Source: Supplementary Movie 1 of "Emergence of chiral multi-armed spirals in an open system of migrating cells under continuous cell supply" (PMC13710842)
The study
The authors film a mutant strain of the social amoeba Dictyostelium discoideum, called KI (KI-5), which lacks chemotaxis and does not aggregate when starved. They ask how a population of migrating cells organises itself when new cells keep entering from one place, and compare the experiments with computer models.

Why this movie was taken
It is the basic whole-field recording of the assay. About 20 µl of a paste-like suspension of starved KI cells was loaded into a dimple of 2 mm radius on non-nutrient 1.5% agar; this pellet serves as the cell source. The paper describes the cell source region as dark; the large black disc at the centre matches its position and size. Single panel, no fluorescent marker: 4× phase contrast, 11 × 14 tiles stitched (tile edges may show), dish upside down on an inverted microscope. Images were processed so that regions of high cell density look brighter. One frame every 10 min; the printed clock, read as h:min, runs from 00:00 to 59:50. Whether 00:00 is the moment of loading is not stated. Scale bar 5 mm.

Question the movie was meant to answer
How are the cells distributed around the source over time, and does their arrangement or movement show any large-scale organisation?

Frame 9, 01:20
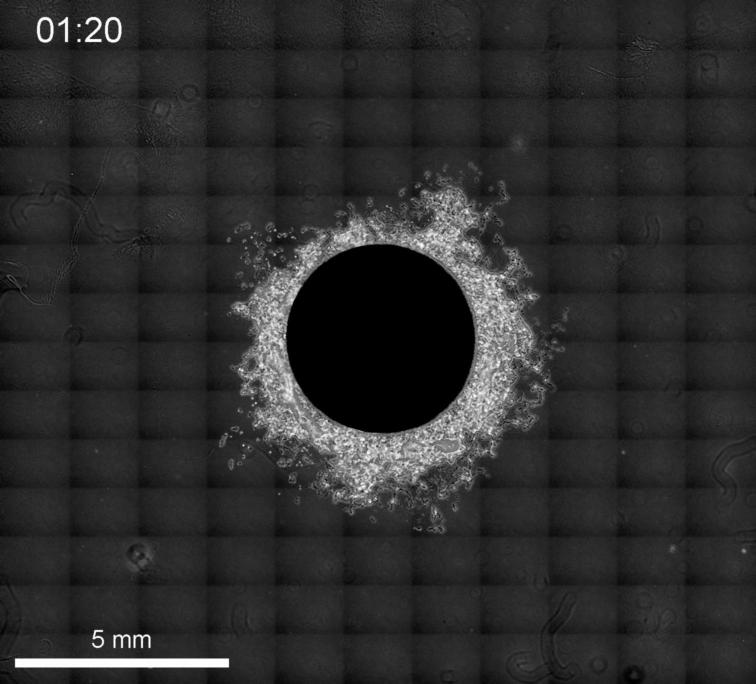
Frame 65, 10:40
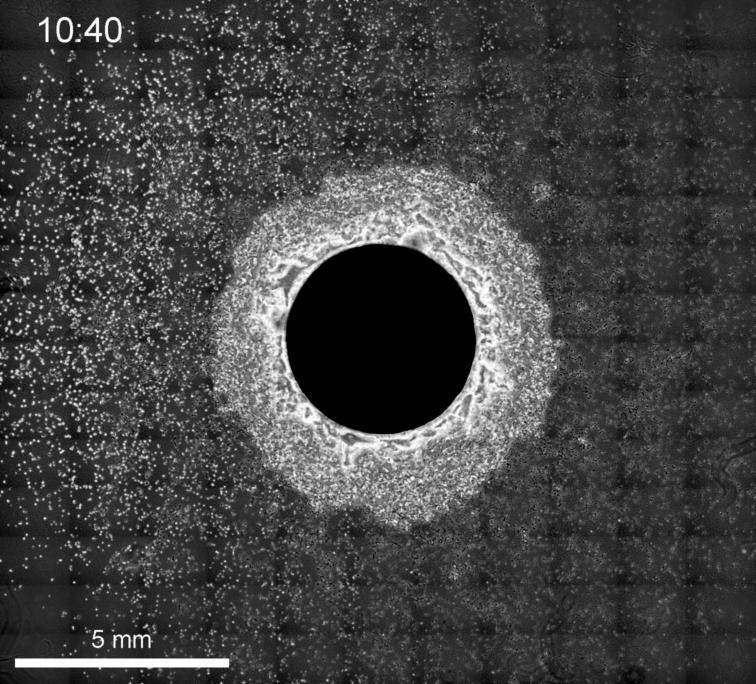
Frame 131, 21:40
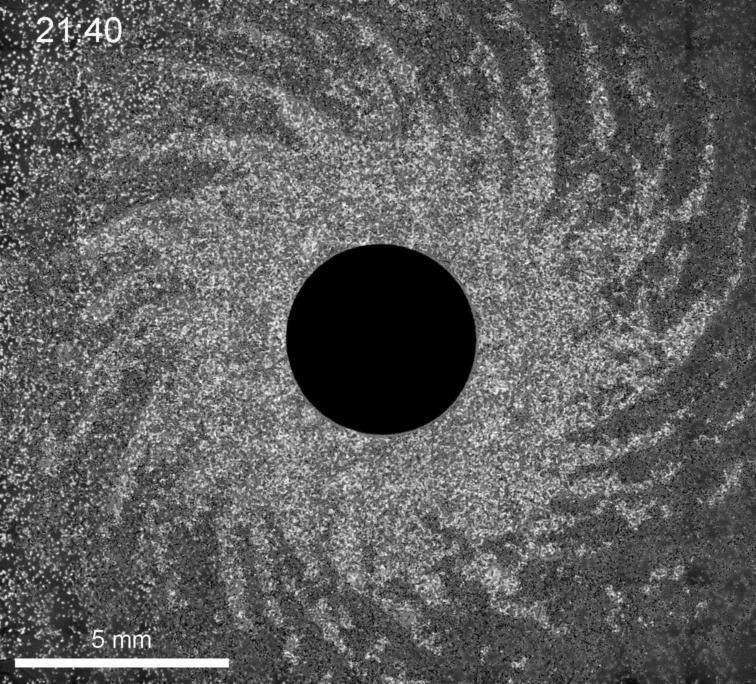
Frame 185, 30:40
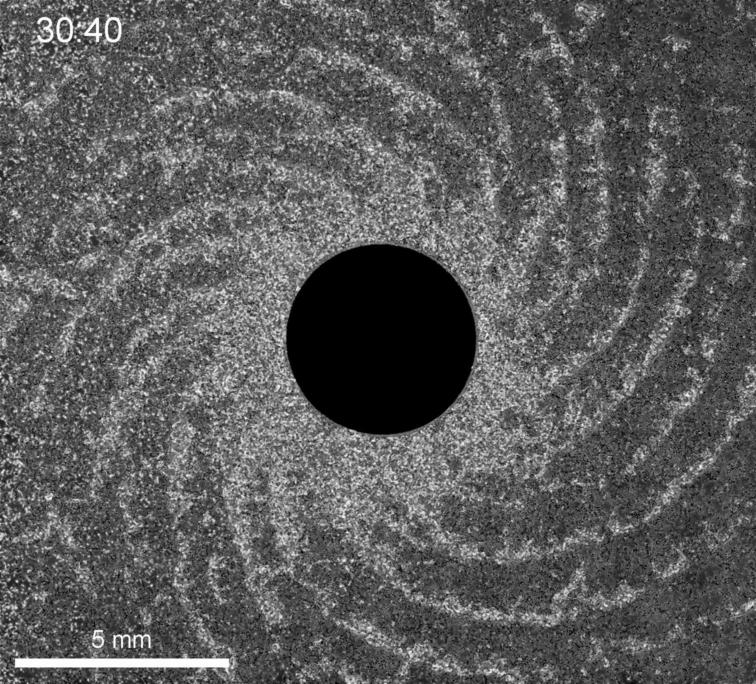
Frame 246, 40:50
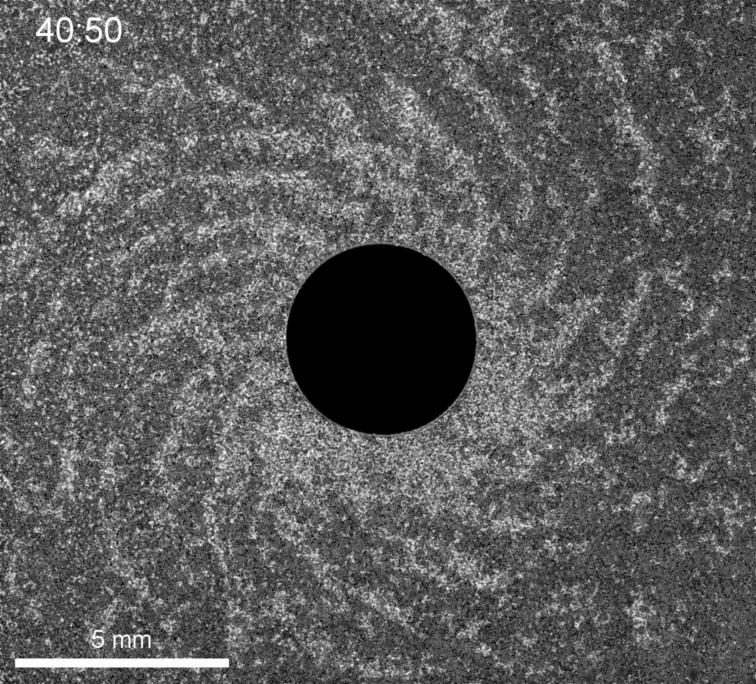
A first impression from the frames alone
Arm shape suggests involutes: cells may simply leave a rotating ring along tangents and go straight. Arms meet the sheet steeply, nearly radially in many places, and become more tangential farther out, while neighbouring bands stay about 1-1.3 mm apart and advance broadside at a steady 20-22 µm/min. Fronts moving at constant normal speed from a rotating circular emitter form involutes of that circle. The emitter's tangential speed should then be close to the band speed; the sheet's margin earlier moved at 25-30 µm/min, which is near but not equal. If so, straight persistent motion plus rotation of the inner sheet would explain the global spiral, with no turning bias needed far out and no cAMP spiral. The geometry also ties arm number to emitter circumference divided by spacing.

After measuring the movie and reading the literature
Spiral arms unwind straight from a rotating core
In one recording, the curved arms have the shape of a thread unwinding from a drum (an involute): bands of amoebae leave the rim of a rotating crowd and, on average, advance without turning at constant speed, as the source paper already reports.

What this movie cannot test comes first. Individual cells are not resolved, so whether cells run straight, or have no turning bias far out, is unknown. Only one experimental recording was available.

A rotating crowd of amoebae surrounds the source and sheds curved arms. The first reader proposed that these are involutes, the curve of a thread unwinding from a drum. That is right for the arms as a pattern, and it is the title of the source paper's Fig. 2.

For an involute, radius times the cosine of the arm angle equals the drum radius. It is nearly constant in three of eight time windows (for example 4.6-4.9 mm early and 3.4-3.65 mm later) and drifts with radius in the others. An Archimedean spiral fits about as well near the core and in several angular subsets, and worse beyond 5 mm. Shape alone is a weak test.

Motion is a stronger one. Of 1450 band tracks started, 920 were usable. Their median speed was 22 µm/min, and the band normal turned +0.02 degrees per 10 min (95% interval -0.10 to 0.16, bootstrapped over 140 blocks). Rigidly rotating Archimedean and logarithmic arms would turn -0.47 and -1.34; both are excluded overall, but after frame 206 the Archimedean is not. This is a statement about averages: single tracks are noisy, and only 551 of 920 lie closer to straight than to Archimedean. The tracker did recover turning in synthetic spirals.

The cell-level half of the interpretation does not follow. In the same mutant, cells cross a band in about 19 min and wander outside it. In the authors' model every particle turns steadily, yet its bands barely turn. Straight bands can be built from turning cells. The shape also cannot exclude an excitable wave, which gives the same curve.

The paper reports the involute, a = V/Omega, uniform speed, tangential departure, the shrinking core and bands travelling 'without noticeable rotation'. Supplementary Figs 1, 2 and 10 plot this. Supplementary Fig. 9 shows the control: with too few cells there are bands but no core and no spiral.

One refinement was not found there. As the core shrinks, outer arm segments should remember a larger core. A delayed-emission fit improves the pooled data, but hardly beyond 5.5 mm and not in two of six angular subsets. It remains a corollary.

Conclusion: the observation is confirmed and the band-level reading is well supported but already published; the cell-level reading is untested.

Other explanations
1) Archimedean spiral: shape alone cannot exclude it near the core (3.59 vs 3.74 degrees). Rigidly rotating, it predicts -0.47 degrees/frame turn; excluded over 920 tracks and in each of frames 116-145, 146-175 and 176-206, not in 207-230. About 8%. 2) Log spiral: rejected by shape (7.5 degrees) and turn in every window. 3) Bands turned at the single-cell bias: reported -1.6 to -3.2 degrees/min is -16 to -32 per frame; 1 of 920 tracks turned that fast. Rejected for bands, open for cells. 4) cAMP or excitable wave: gives the same involute, so no geometric test excludes it; signalling was not tested here. Against it are the non-chemotactic strain, polar-ordered moving cells (Fig. 1f), and the paper's remark that free band ends never curl. About 3%. 5) Tiles, drift, repeated frames: excluded.

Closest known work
PMC13710842 (source; opened, about half the text plus keyword passages): same involute, V, a = V/Omega, tangential departure and shrinking core, bands that do not rotate. It does not claim that cells run straight, and needs chirality for core rotation. Left as new: only a numerical band-turning limit and a tentative emission delay. PMC7213982 (eLife 2020; opened at keywords): same mutant, periodic bands about 1 mm apart at 0.5 µm/s; persistent cells inside, random outside; no central source or spiral in the passages read. PMC3725511 (Sci Rep 2013; abstract only): soliton-like bands in non-chemotactic Dictyostelium. Excitable-media involutes: the source's refs 36 and 37, not opened. PMC10626652 (abstract only): circle involutes keep constant branch spacing; crystallography model.

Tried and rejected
Autocorrelation arm spacing: no azimuthal side peak; temporal period about 6-7 frames is weak. Sheet edge from half-maximum brightness: too blurred and output truncated, so the emitter radius was not independently measured. First tracker control failed for lack of tracks; rerun with lower noise. Nominal standard errors in a check ignored overlapping tracks; replaced by the block bootstrap. Retarded Archimedean and log fits did not improve. Delayed emission as a finding: not robust, and Movie 7's rise of r*cos(psi) near the core looks larger than delay would give. Three searches found no closer paper.

